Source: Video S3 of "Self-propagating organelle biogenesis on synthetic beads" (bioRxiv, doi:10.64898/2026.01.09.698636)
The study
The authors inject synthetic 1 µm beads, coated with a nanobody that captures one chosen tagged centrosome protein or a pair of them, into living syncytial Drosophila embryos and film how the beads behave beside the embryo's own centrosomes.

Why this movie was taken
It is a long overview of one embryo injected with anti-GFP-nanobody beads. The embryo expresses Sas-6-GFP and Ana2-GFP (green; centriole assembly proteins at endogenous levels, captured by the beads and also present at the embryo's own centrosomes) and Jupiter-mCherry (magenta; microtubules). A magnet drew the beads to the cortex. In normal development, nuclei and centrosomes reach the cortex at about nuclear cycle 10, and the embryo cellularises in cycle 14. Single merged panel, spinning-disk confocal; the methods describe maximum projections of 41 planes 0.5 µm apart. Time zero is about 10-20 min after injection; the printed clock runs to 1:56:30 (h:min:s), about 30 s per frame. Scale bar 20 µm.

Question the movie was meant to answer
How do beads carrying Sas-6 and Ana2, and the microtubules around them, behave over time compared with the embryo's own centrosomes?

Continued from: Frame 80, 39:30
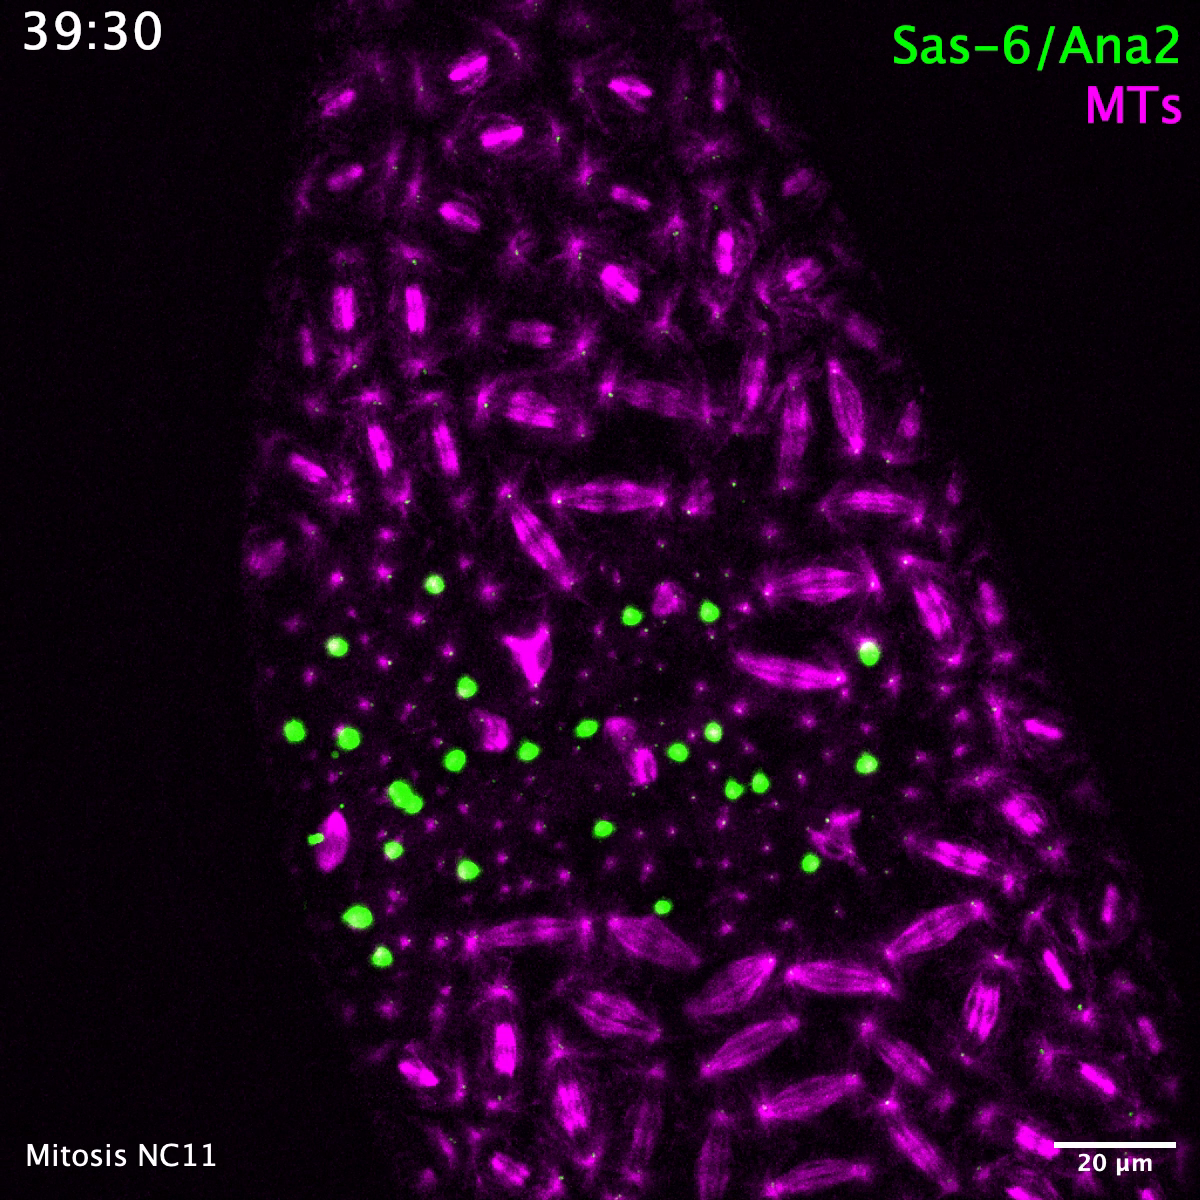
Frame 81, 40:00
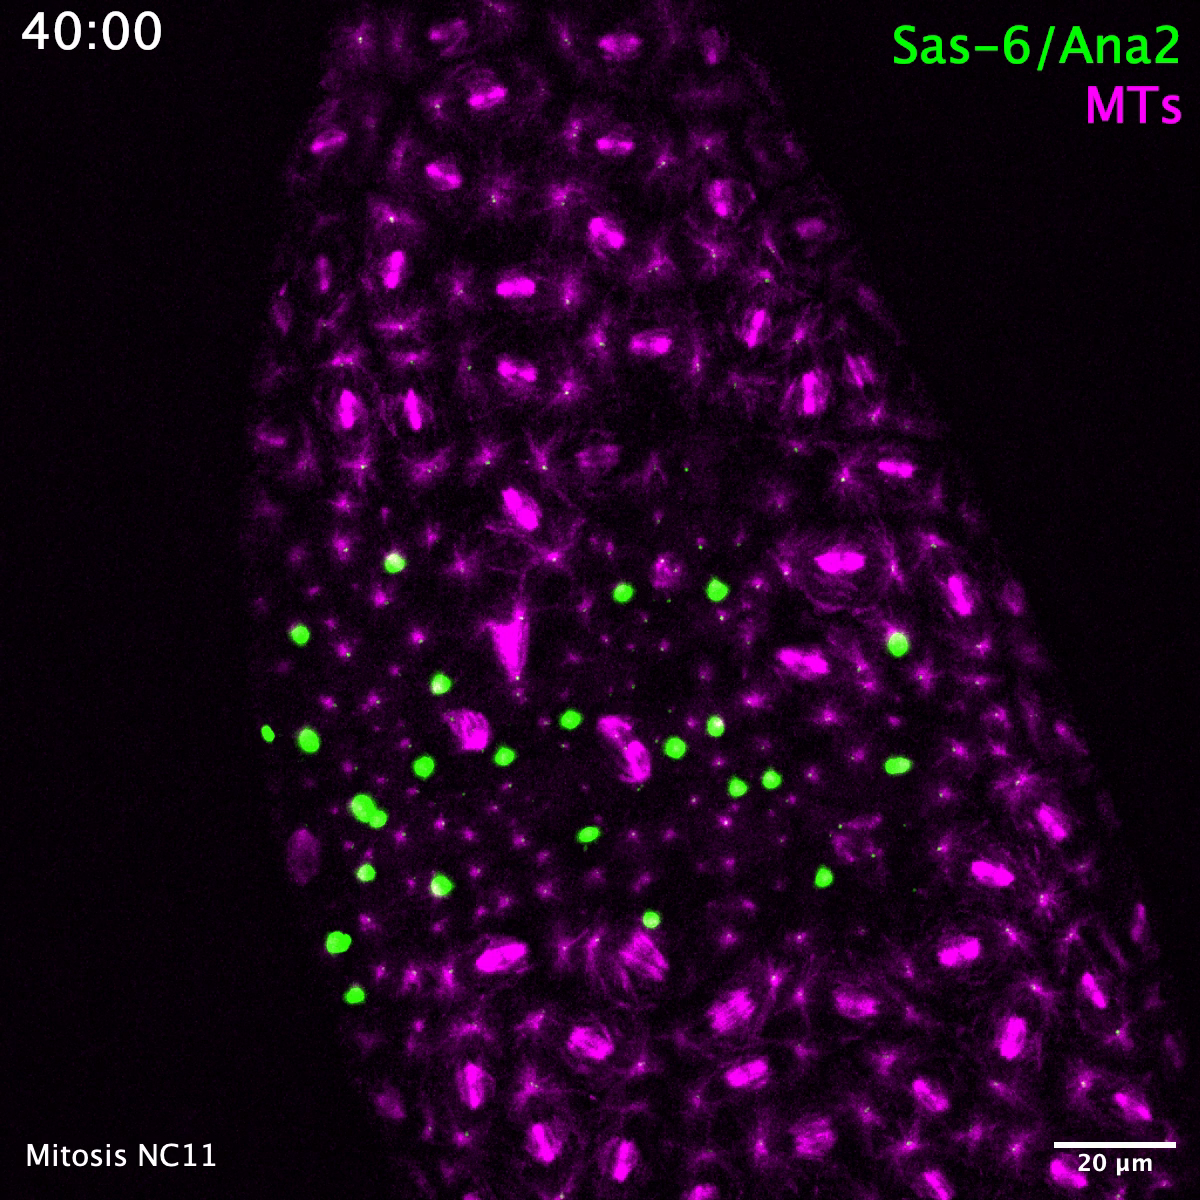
The wave of mitotic exit crosses the bead zone. Bordering spindles, elongated at 39:30, now have short, dense midzones and star-shaped polar asters, so their lag is again made up within about 30 seconds. One next to a bead leaves a splayed midzone, perhaps from poorly focused poles.

The irregular arrays respond differently. Two inside the zone develop parallel, midzone-like bundles, so they seem to sense falling Cdk activity despite poor poles. The bead-free three-pointed array narrows to a wedge without a midzone. The lens-shaped mass near the edge beads rounds and fades, and the array flanked by Jupiter-poor Sas-6/Ana2 dots loosens into faint patches, suggesting failed division.

Many free foci strengthen into small asters while most beads remain Jupiter-poor, repeating the order seen after mitosis 10. Beads and spindles also move outward from the zone's middle, many by about 6-8 µm. This recurrence supports a flow tied to mitotic exit, probably cortical or cytoplasmic.

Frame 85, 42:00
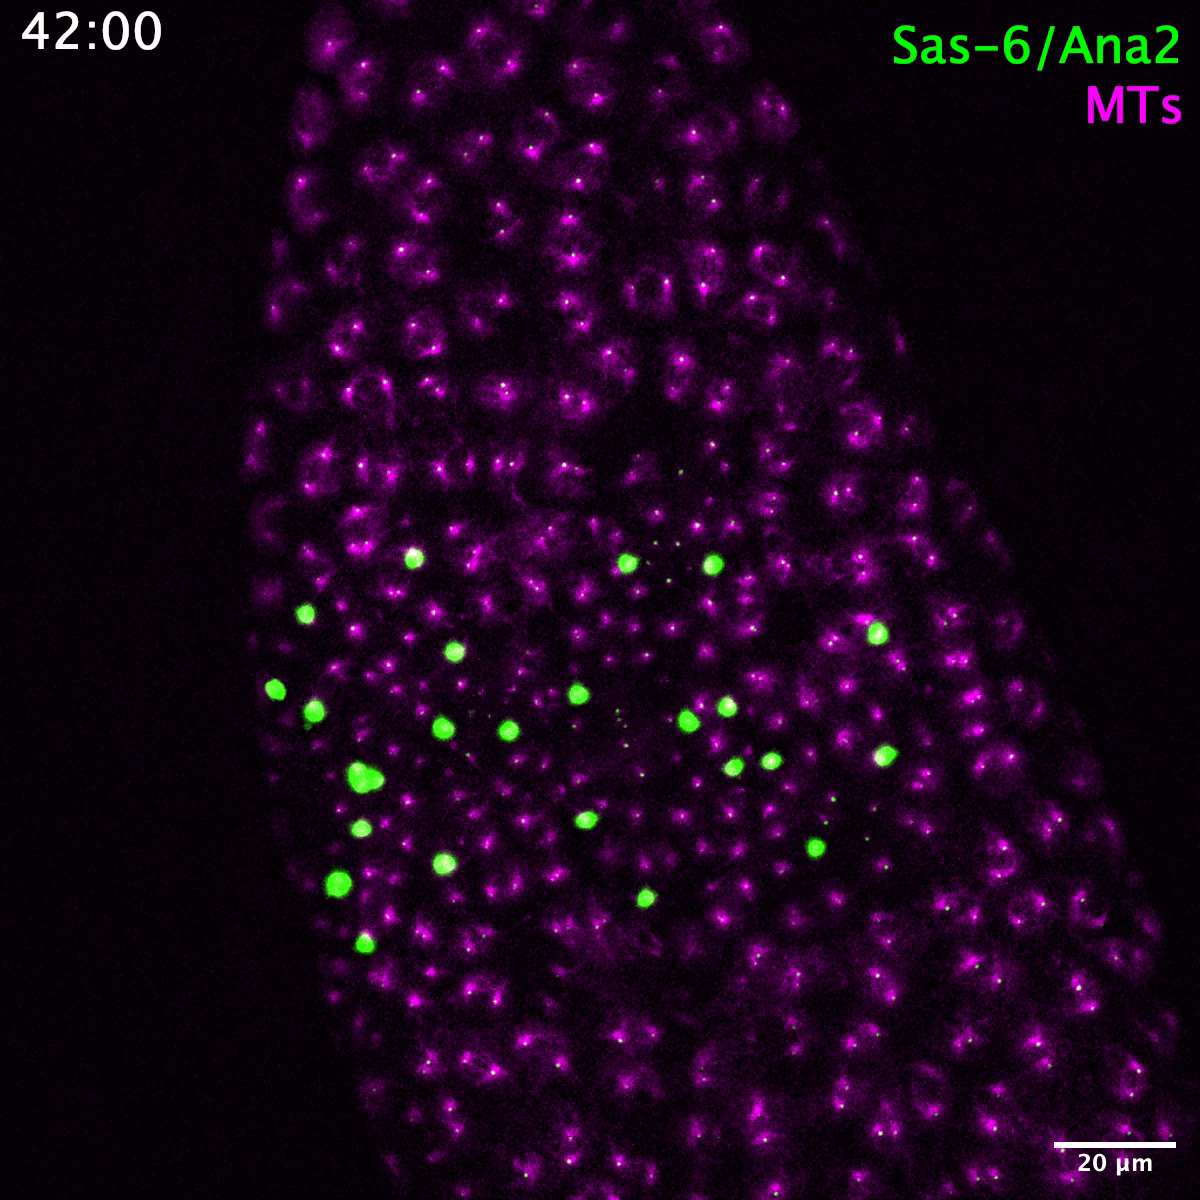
The embryo leaves mitosis 11 and probably enters interphase 12. Midzones dissolve mostly within about a minute, and away from the beads paired endogenous centrosomes, many with Sas-6/Ana2 dots, flank nuclei outlined by Jupiter. The three-pointed array shrinks and disappears by 41:30; the array in the middle of the zone and the splayed midzone beside a bead last slightly longer. Their loss without lasting arrest again suggests faulty geometry more than a sustained checkpoint delay.

Inside the zone, free asters brighten into a fairly even lattice without clear nuclear outlines, perhaps spaced by mutual repulsion. Most have a Sas-6/Ana2 dot at the centre, and by 42:00 several show two dots side by side, at the same phase as endogenous centrosomes. That is what disengaging, duplicating centrioles would do, so these particles are more centrosome-like than before. Several beads regain Jupiter, but only modestly.

Tiny Jupiter-poor Sas-6/Ana2 dots cluster where the middle array and the failed array disappeared. They may be weak bead-derived particles or inactivated centrosomes; in other work, damaged nuclei in early fly embryos trigger such inactivation.

The outward flow reverses after about 40:30-41:00, carrying beads near one end of the zone back by up to about 10 µm, consistent with a brief contraction and recoil at mitotic exit.

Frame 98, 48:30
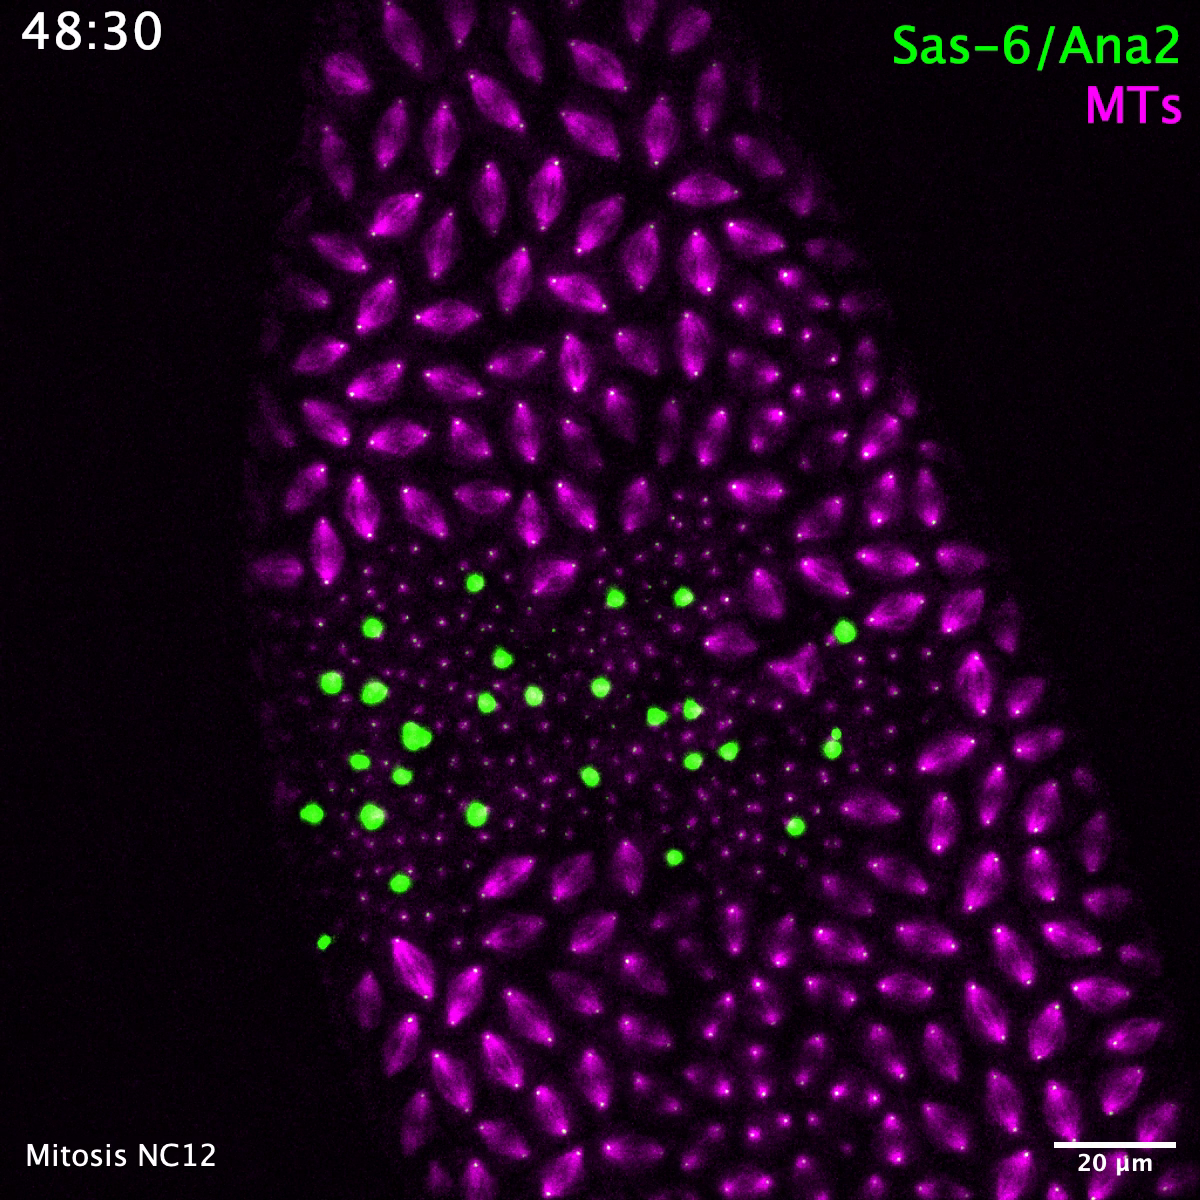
The embryo passes through interphase 12 and assembles its mitosis 12 spindles, entering about 11-12 minutes after the previous entry, so the cycle is slowing slightly. Endogenous centrosomes separate and become compact by 46:30. Spindles begin near one end of the embryo and in a patch beside the edge beads by 47:30, then spread rapidly. At 48:30 many bordering spindles are assembled, while pockets well away from the beads still show mainly polar foci. Bead proximity alone therefore does not set the lag.

The bead zone now contains almost no spindles. Damaged nuclei there were probably lost, perhaps by sinking inward. A new three-pointed array forms at its border by 48:00, without a bead at any tip.

Free asters in the zone appear to duplicate with the endogenous centrosomes. Paired Sas-6/Ana2 dots within single asters move apart into two asters around 42:00-44:00, and dots among the beads rise by about half over the interphase; by 47:00 about nine in ten Jupiter foci have one. Self-duplicating centrosomes, seeded by beads or left by lost nuclei, explain this better than shed debris. The foci then shrink in mitosis to well below the Jupiter of endogenous poles. Beads regain weak caps around 43:00-45:00, then lose most Jupiter again, a third repetition supporting cell-cycle control.

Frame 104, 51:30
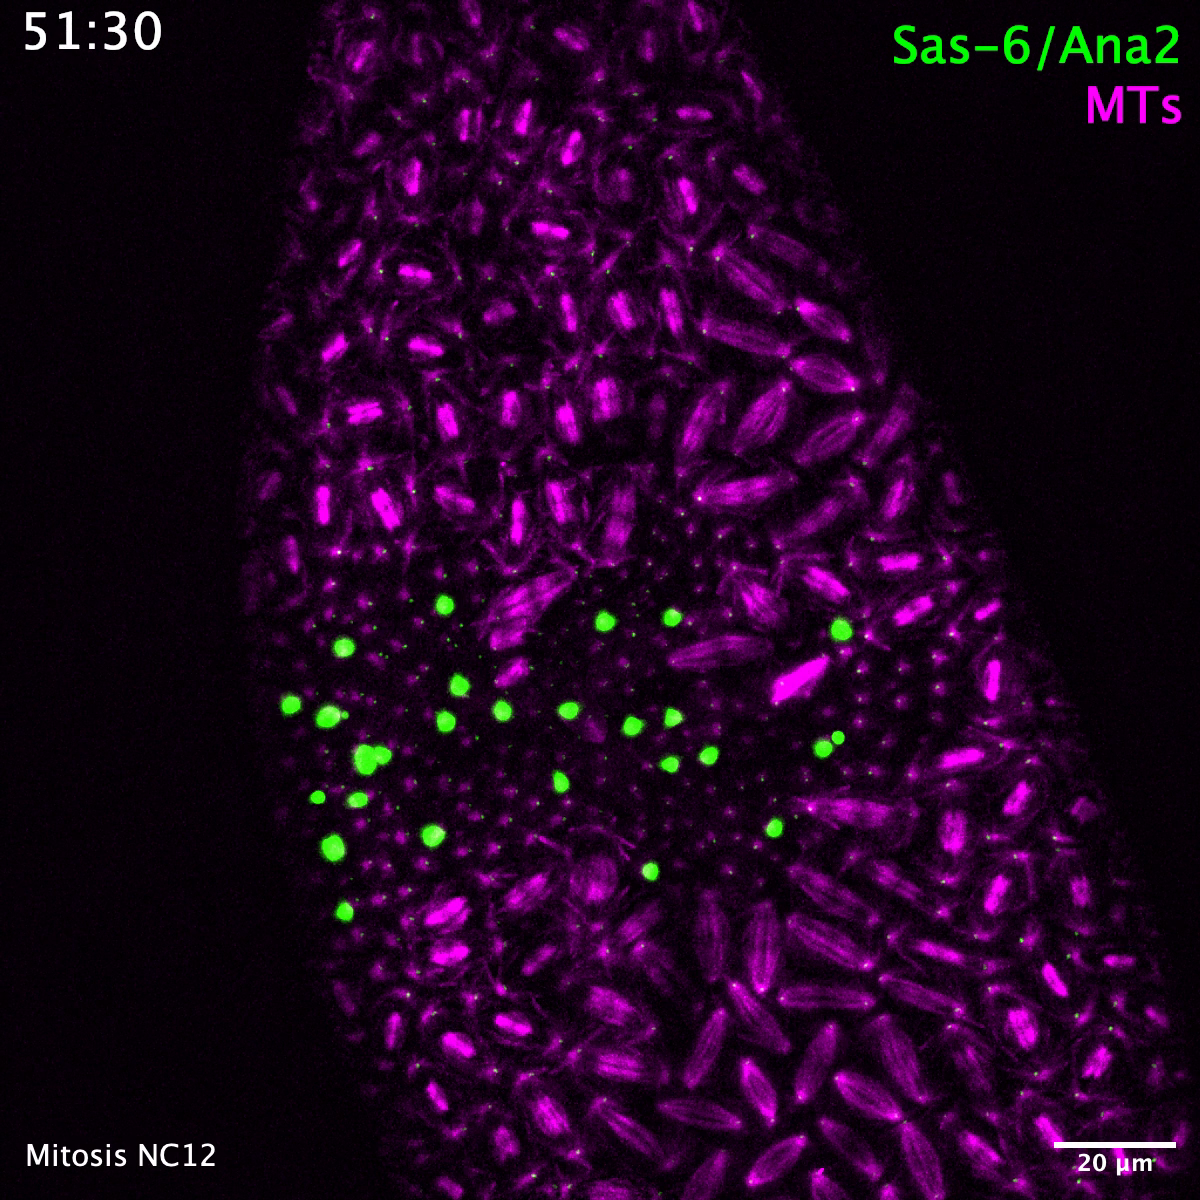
Mitosis 12 moves from metaphase into anaphase and telophase. The pockets that entered late finish their spindles by about 49:30, so nearly all nuclei are in metaphase by 50:00. Elongation begins near one end of the embryo by 50:30, and by 51:30 many spindles have short, dense midzones with curved astral microtubules regrowing around them. The late-entering pockets are only elongating, so local cell-cycle timing carries through to exit even away from beads.

The three-pointed array condenses into a dense wedge but forms no clear midzone. At the zone's border, a spindle elongates while a faint Jupiter mass appears beside it; by 51:30 their bundles overlap in a broad, splayed array, perhaps because poorly focused or extra poles disturb the midzone.

Within the zone, beads are nearly bare of Jupiter and most free foci still build no spindles, consistent with a need for nearby chromosomes. A small, late array does condense among the beads by 51:00-51:30, and a fainter one near it, so some chromatin probably remains there. Many beads drift about 4-7 µm, largely toward one side, from 50:30. Flow thus recurs at mitotic exit, though not as the earlier symmetrical spreading.

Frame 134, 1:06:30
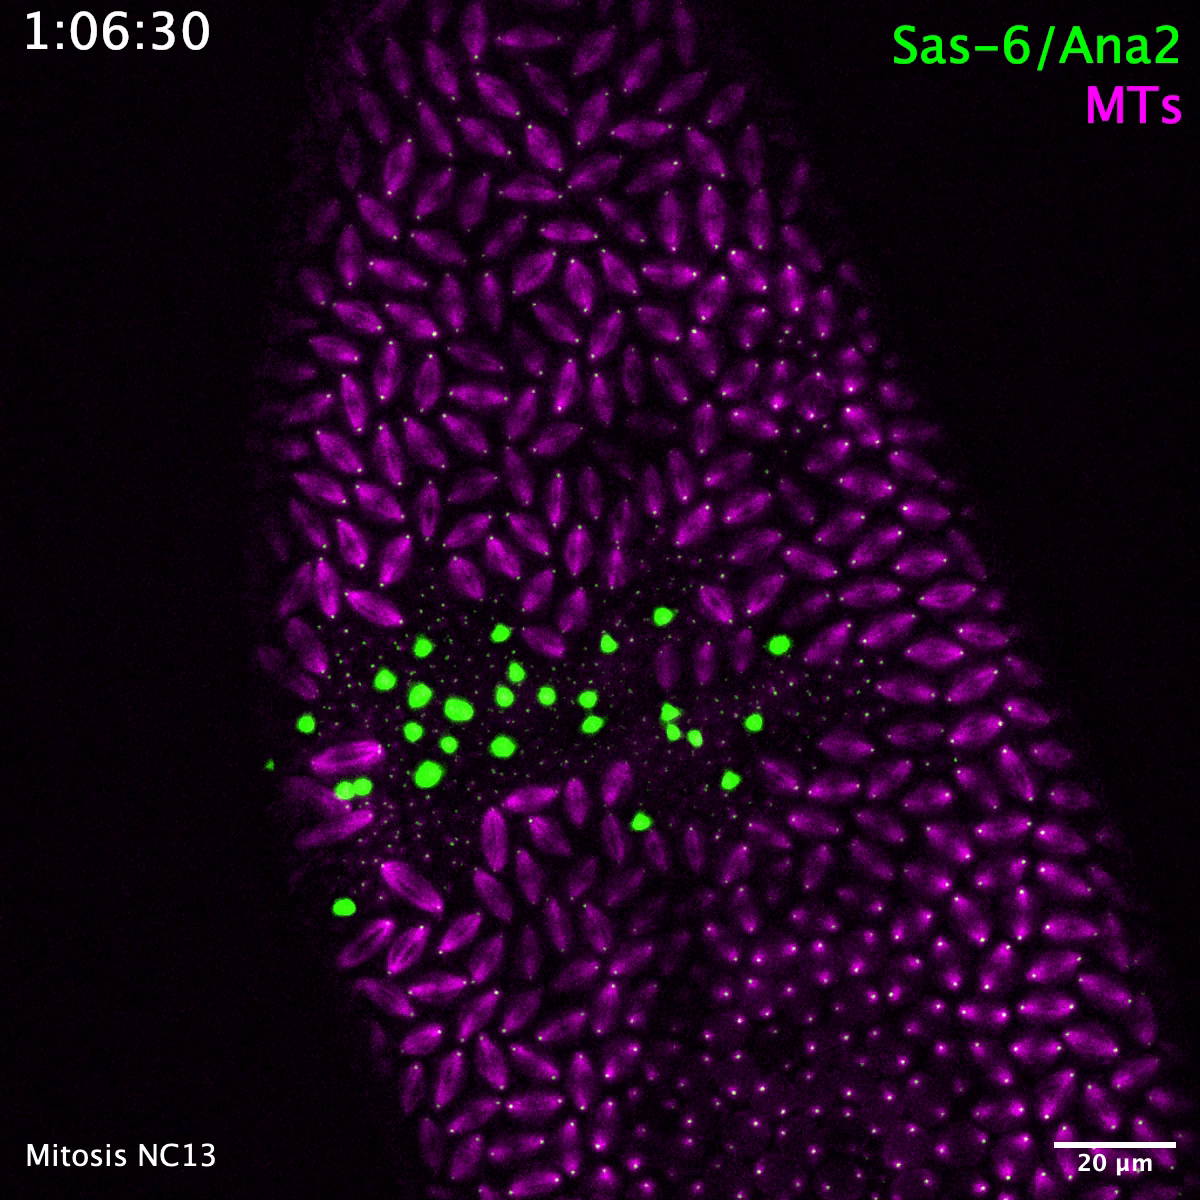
The embryo completes interphase 13 and enters mitosis 13, about 16-17 minutes after its previous entry. This continued slowing fits known Chk1-dependent delays as nuclei multiply. The denser nuclei now build metaphase-like spindles of about 9-10 µm, compared with roughly 11-12 µm in mitosis 12, 13 µm in mitosis 11 and 15-16 µm in mitosis 10, probably as they share limited components and space.

At the preceding exit, bordering spindles move apart on either side of the zone at 52:00, so the outward flow returns. Two or three compact arrays among the beads last until about 53:30, after most midzones have gone, then fade, so a few chromatin masses there probably miss the normal timing and fail to divide.

The first arrays form beside the edge beads from 1:02:30, and spindles along one border by 1:04:00. Most others follow by 1:06:30, while a large pocket far from the beads still shows only polar foci. Mitotic timing is therefore regional, and my earlier suggestion that beads delay nearby nuclei looks wrong as a general rule.

The beads regain weak Jupiter around 54:00-56:30, then lose it, a fourth repetition. Sas-6/Ana2 dots in the zone rise by about half, and more than nine in ten interphase Jupiter foci contain one, strengthening the case for duplicating, centriole-containing organisers. By mitosis 13 these dots are almost bare of Jupiter, while endogenous poles stay bright.

